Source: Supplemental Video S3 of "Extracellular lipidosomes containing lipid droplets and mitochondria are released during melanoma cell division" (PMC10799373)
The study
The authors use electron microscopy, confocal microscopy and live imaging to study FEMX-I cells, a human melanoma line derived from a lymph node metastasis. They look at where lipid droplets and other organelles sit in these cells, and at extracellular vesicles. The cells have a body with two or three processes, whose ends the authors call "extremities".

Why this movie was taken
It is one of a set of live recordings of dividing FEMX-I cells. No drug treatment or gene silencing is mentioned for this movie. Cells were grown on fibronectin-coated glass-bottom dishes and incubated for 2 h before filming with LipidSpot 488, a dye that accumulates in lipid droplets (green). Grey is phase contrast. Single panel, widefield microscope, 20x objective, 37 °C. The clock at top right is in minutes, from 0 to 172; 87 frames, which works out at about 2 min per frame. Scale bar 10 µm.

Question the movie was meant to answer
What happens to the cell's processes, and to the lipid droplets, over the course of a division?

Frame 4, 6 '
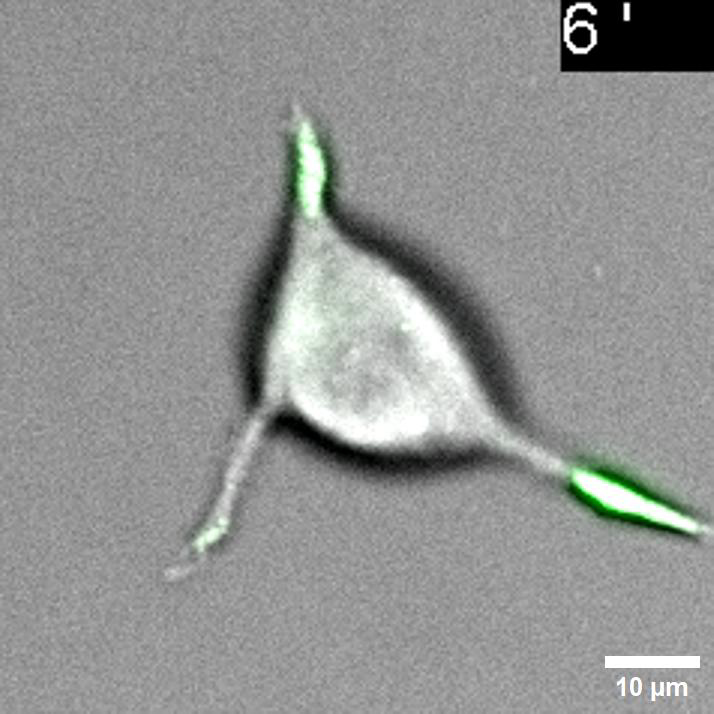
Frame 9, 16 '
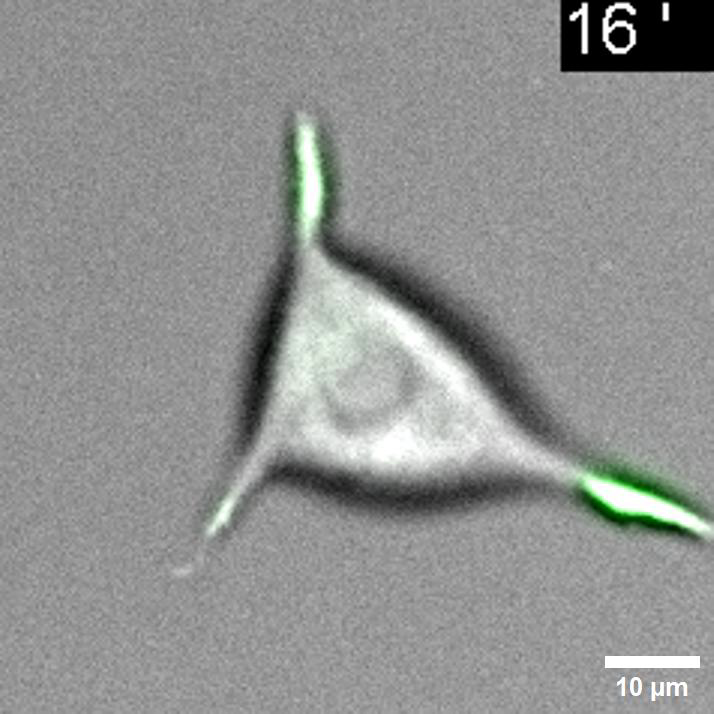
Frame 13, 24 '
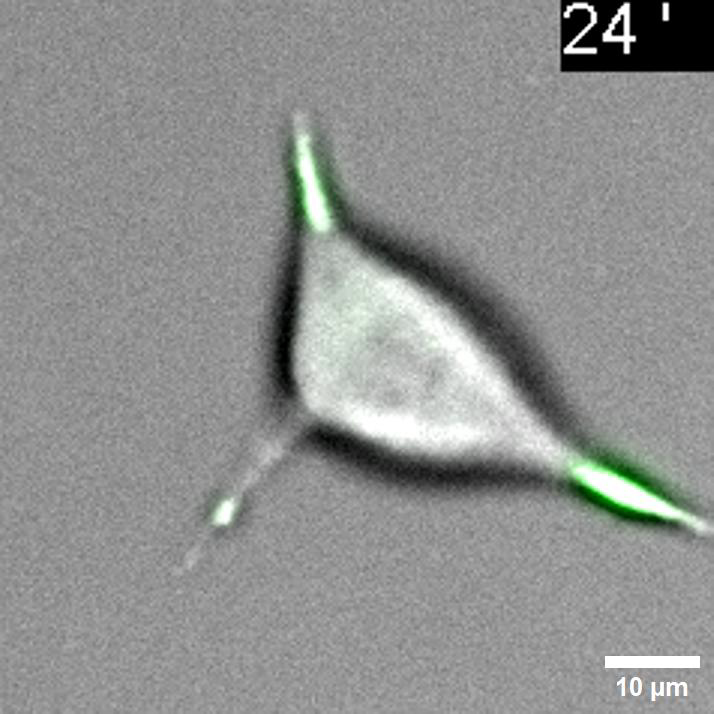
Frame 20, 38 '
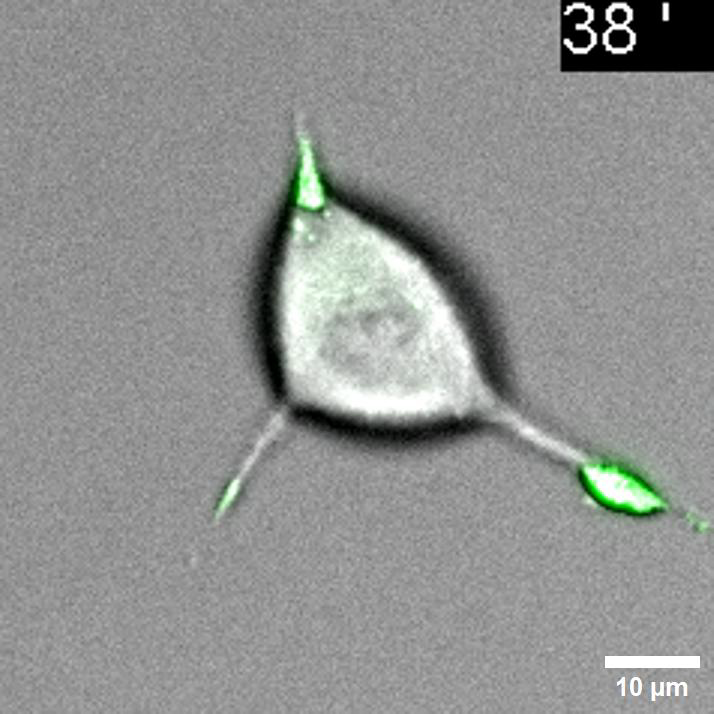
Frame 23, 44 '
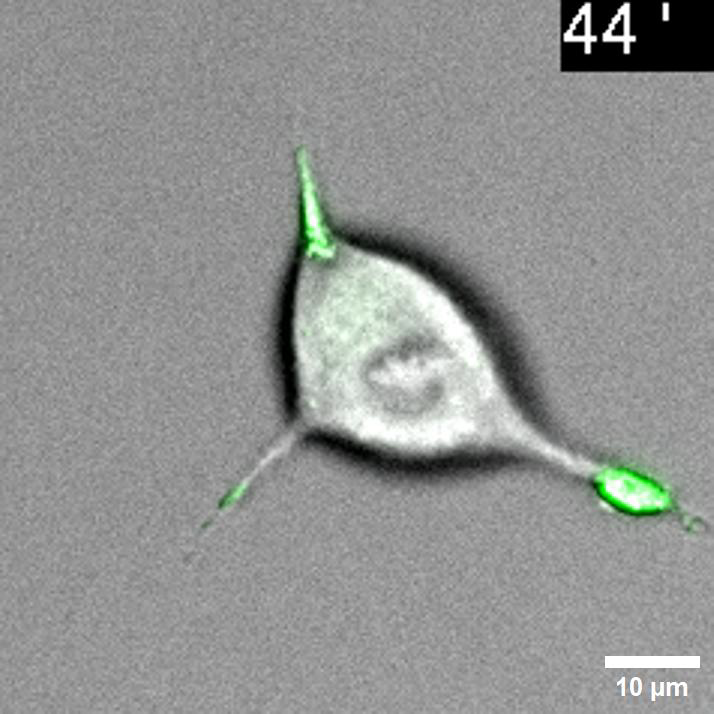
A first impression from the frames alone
Droplets stay out of the body even when the shaft disappears. Seen: from about 8 to 28 min the body advances until the narrow shaft of the large extremity is gone and its LipidSpot mass tapers straight into the body. The upper mass also abuts the body for tens of minutes. The border stays sharp, with only a few droplets inside the upper base at 38 min. When the body withdraws at 28-34 min, the large mass shortens into a compact swelling and a clean shaft reappears. Inference: a narrow neck alone cannot explain the retention. Droplets may be tethered to each other or to a local cytoskeletal or ER scaffold, or held by sustained outward transport. The notes mention non-entry but do not make this argument against a neck.

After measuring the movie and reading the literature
Fat droplets stay clustered at melanoma cell tips
At three tips of two melanoma cells, packed fat droplets stayed as a block for tens of minutes to hours although the cell behind them showed no visible narrowing, so a thin stalk is not needed to hold them, but the movies do not show what does.

What holds the droplets cannot be tested here: there is no cytoskeletal marker, tracking or perturbation. The question left is whether a narrow neck is needed, and at the 3 tips I measured, in 2 cells, none was resolved.

The first reader's main example is the large extremity. The body moves outward: the distance from the droplet border to where the cell is 4 µm wide falls from 16 to about 7 µm at 18-22 min, and a long shaft is back by 32-38 min. My two width measures disagree. Counting bright pixels suggests a neck of about 1-2.7 µm, but the dark halo of the mass cuts that measure. The outer outline shows a smooth taper at 22-28 min with no constriction, and the same measure finds the shaft at 32-36 min. I accept that the mass tapers into the body, but an unresolved neck remains possible, since these frames are also slightly out of focus.

The upper extremity is the better case. In 18 of 18 frames the outline behind the border is at least as wide as inside the mass, reaching 7-13 µm from 26 min, yet the droplets remain one cluster. It is not a perfect border: single droplets lie inside the base and green there doubles from about 7 to 15 grey levels.

Video S1 gives the strongest repeat. In 33 of 33 sampled frames over 256 min, the cell behind the droplet block is wider than the block, while dye falls from 125 to 20 grey levels within 2 µm behind the border. That is one tip of one cell. Video S7 was judged only by eye. CD133-silenced cells have no tip clusters. Video S4 and fixed cells show droplets in the body too, so exclusion is not a general rule.

After rounding, dye stays concentrated at both former sites from 64 to 106 min but fades by about half. The saturated centre hides any release.

A cohesive or locally held cluster is the best inference. Adhesion or crowding, a filament scaffold and outward transport remain open. The source paper already shows droplets at broad and narrow ends and suggests cytoskeletal stabilisation; its stills of this movie skip the episode. Clustering and vimentin anchoring are known in other cells. What remains is a small measured addition, worth testing with fast confocal imaging, a membrane marker, and microtubule or vimentin disruption.

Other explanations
1. A neck below the resolution. For: bright-pixel widths of about 1-2 µm beside the border in both processes. Against: outer outlines in 18 of 18 upper frames, and S1 in 33 of 33. Sole cause: 0.07; for the large tip alone it is not excluded.
2. Crowding or droplet-droplet adhesion, no tether. For: tightly packed droplets in SEM (Figs 1D-E, 3F). Against: the mass reshapes within minutes yet does not disperse; TEM shows cytoplasm between droplets (Fig. 1F). 0.3.
3. Sustained outward transport. For: tubulin at the tips (Fig. 6C), redistribution between daughter tips. Against: caps outlast the processes, though fading. 0.25.
4. Filament, ER or adhesion-site scaffold. For: vimentin among droplets (Fig. 6A). Against: correlation only. 0.3.
5. Display clipping hides body droplets. Headroom near the upper base is 29-81 grey levels and droplets are seen there at 38 min: 0.05 before rounding, a serious limit after about 60 min.

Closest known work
Nearest: PMC10799373 (opened), same cells and movie. It has the tip clusters, broad and narrow ends, and the stabilisation idea. Left as new: only the measured persistence without a visible constriction at 3 tips in 2 cells.
PMC3692517 (opened passages): tight Plin1-induced clusters that disperse by phosphorylation and microtubules and need moesin. Same: clusters with no membrane barrier. Differs: near the microtubule organising centre; Plin2 did not induce clustering, whereas these droplets are Plin2-positive.
PMC3938729 (opened passages): adipocyte droplets linked to vimentin through perilipin. Same: filament anchoring. Differs: no processes, no live retention.
PMC3764060 and PMC4446796 (abstracts only): AUP1 clustering; dispersion on detyrosinated microtubules.

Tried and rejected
My own first reading, that a neck of about 2 µm remains at the large tip at 22-28 min, was weakened when rim-to-rim width found none; both are reported. Laplacian focus index: noise-dominated. First puncta detector: 0 in every frame, failed its positive control at 38 min. Second: 3-17 maxima, mostly phase texture, counts not used. Row-wise upper width: cut by halos. Large-tip area at 28 min and the S1 minimum area of 227 px are probably segmentation errors, reported but not relied on.

